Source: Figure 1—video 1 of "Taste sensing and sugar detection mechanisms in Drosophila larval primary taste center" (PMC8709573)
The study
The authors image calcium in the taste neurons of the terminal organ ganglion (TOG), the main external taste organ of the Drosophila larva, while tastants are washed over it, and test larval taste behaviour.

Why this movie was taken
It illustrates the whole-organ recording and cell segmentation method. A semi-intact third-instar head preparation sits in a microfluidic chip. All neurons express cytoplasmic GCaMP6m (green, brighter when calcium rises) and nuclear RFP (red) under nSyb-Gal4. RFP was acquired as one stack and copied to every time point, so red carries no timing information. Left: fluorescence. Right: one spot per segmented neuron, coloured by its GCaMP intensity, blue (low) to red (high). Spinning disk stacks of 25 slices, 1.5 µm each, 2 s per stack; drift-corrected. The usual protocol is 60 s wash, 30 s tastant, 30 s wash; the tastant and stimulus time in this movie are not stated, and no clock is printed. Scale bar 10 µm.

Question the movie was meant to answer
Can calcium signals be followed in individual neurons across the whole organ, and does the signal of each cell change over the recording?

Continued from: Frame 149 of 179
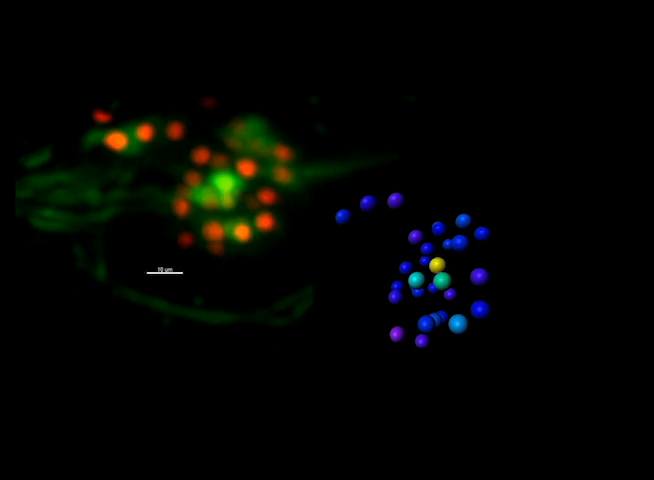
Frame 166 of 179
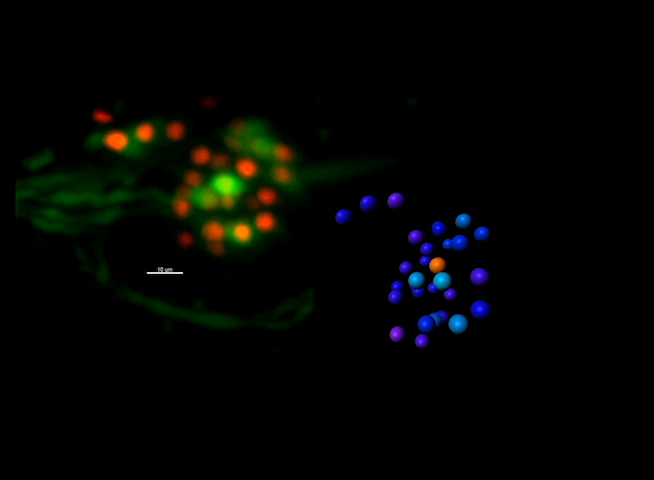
The original brightest neuron restores and holds its high calcium, so its return is a lasting change rather than a one-stack artefact. Its GCaMP reading climbs again at frame 151, stays near the top of the range to about frame 165, then eases at frame 166, with a large, intensely bright soma throughout. The plateau matches its level before the fall at frame 112, so it looks like a return to ongoing activity, without a clear rebound above it.

The cell beside it declines in parallel, over about six stacks, to roughly the level it had at the start, and little cytoplasmic GCaMP now surrounds its nucleus. Calcium being pumped out after firing stops could give this tail, although the indicator alone should decay faster, so weak firing may have continued. A soma settling back under its own spot as the tissue tilts would give a similar handover.

The bright neighbour slips further and does not recover, so depth change, bleaching or a lasting fall in its calcium is possible. The neuron on the opposite side and the edge neuron stay near their low levels. No quiet neuron is recruited, so the organ is close to its earlier pattern, as expected of a final wash.

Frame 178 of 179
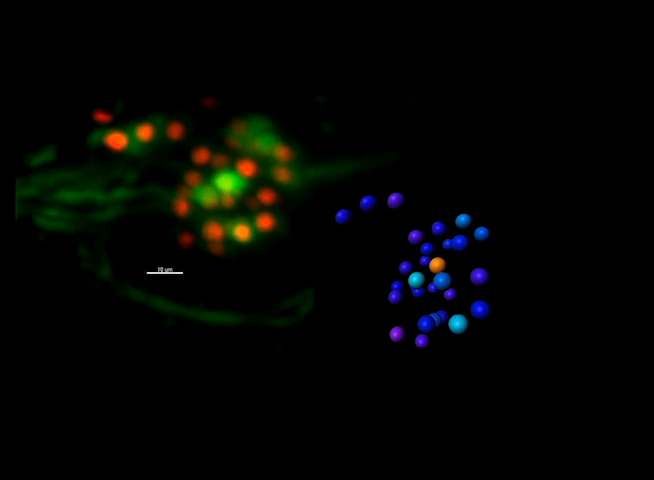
The ganglion holds its restored pattern, with the original brightest neuron still far above every other cell in the GCaMP map. Its reading eases slightly by frame 170, recovers at frame 172 and stays near there, within the wavering it showed at the beginning. Continued firing balanced by calcium pumping could hold it there, as could high sensor expression.

The cell beside the pair slips a little further, to just below its starting level, so its earlier rise is completely over. The neuron on the opposite side rises modestly from frame 172. The bright neighbour also gains slightly at frame 172. The tissue shifts by about 0.6 µm in that step, so sampling is the likelier cause, though weak excitation is possible. The edge neuron holds.

No quiet neuron is recruited in this interval. By the usual protocol this is the last part of the wash, and the pattern fits it: the cells that changed together have returned, apart from the bright neighbour, which stays well below its earlier level.

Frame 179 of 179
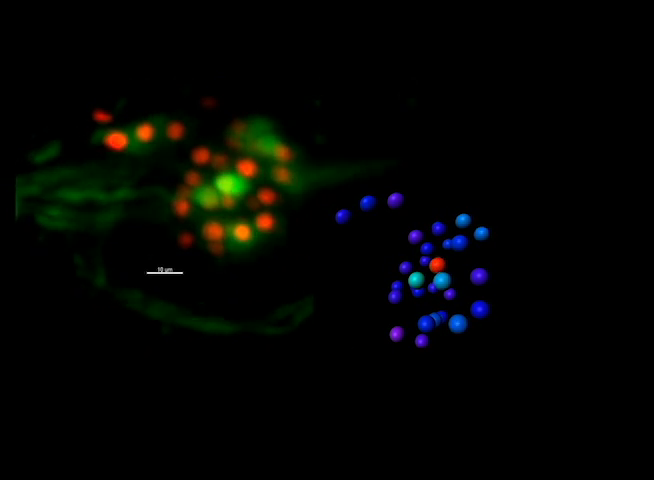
The ganglion ends with another tissue movement, and the original brightest central neuron is still its most active cell. That cell's GCaMP reading jumps toward the top of the range in this one step, with its soma intensely bright and spreading toward the dendrite side. Renewed firing and calcium entry are possible, but one stack cannot separate them from better sampling.

The distant curved fibre shifts by roughly 2.5 µm, and the axon fibres and central somata by a little under 1 µm, so mechanical displacement is the stronger explanation. The neuron on the opposite side of the ganglion falls, reversing its gain since frame 172, as its cytoplasm slides off its copied nucleus. The bright neighbour and the cell beside the pair rise slightly. The two cells that moved in opposite directions at frames 112 and 149 now rise together, so they do not always trade signal, although spillover could raise the smaller one.

The edge neuron holds and no quiet neuron is recruited, so this last change is not evidence of a new, organ-wide taste response.

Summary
Terminal organ neurons detect chemicals at their dendrites. Excitation lets calcium in, which GCaMP6m reports in the soma, and axons carry the firing to the brain. Resting calcium signal was uneven: two central neurons were bright, a few intermediate and most low.

The 179 frames hold only about 60 different stacks, or two minutes at 2 s each, the length of the usual protocol. That would place the tastant at about frames 91–135, though it is not marked. In the presumed wash an edge neuron rose by about frame 16, held, and sank from frame 44.

The main event ran from frame 112 to 148, about 24 s. The brightest central neuron lost roughly half its reading, the cell beside the pair became the most active, the neuron on the opposite side peaked at frame 116 and decayed, and a margin soma brightened. At frame 149 the brightest neuron returned abruptly and the cell beside it fell back. The bright neighbour dropped at frames 136–140 and stayed low. This fits a selective taste response with delayed fluid exchange, but is not proof of one.

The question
Yes for following cells, with limits. About 30 segmented cells each keep a position and a GCaMP value throughout (frames 1–179). Several clearly change, with different courses: sustained, adapting and suppressed (frames 112–148). Many low cells barely change, so the movie does not show that every cell's signal changes.

Sideways movement does not explain the main event: shifts were about 0.6 µm or less for these cells at frame 112 and under 1 µm at frame 149, while the exchanging spots lie about 4 µm apart. The real jump at frame 134, about 2 µm, moved and dimmed two cells together. Depth or tilt stays possible, because a nearby fibre and outlying cells dimmed from about frames 91–95 and brightened again at frames 134–140. With no marked stimulus, a taste cause is inferred, and low readings do not prove insensitivity.

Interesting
1. From frame 112 the brightest central neuron falls as the cell beside it rises, and both reverse by frame 149. One tastant may suppress one neuron and excite its neighbour. The timing is clear; the cause is less so, since their combined signal stays roughly constant, as a tilting soma would also give. Express GCaMP in each neuron alone, image nuclei live, and repeat tastant and plain-wash switches.

2. The opposite-side neuron jumps at frames 112–116 and is near baseline by frames 131–136, while the cell beside the pair stays high. Phasic and sustained cells could encode onset and presence. Its decay is clear until the jump at frame 134. Vary tastant duration and see whether each course follows it.

3. Two outlying neurons on the presumed axon side dim from frame 91. Their cytoplasm brightens again at about frames 134–149, but their spots stay low, so bleaching alone does not explain the dimming and the late readings probably miss the cells. They may belong to a neighbouring ganglion. Record with a calcium-insensitive cytoplasmic marker in every stack and trace their dendrites.

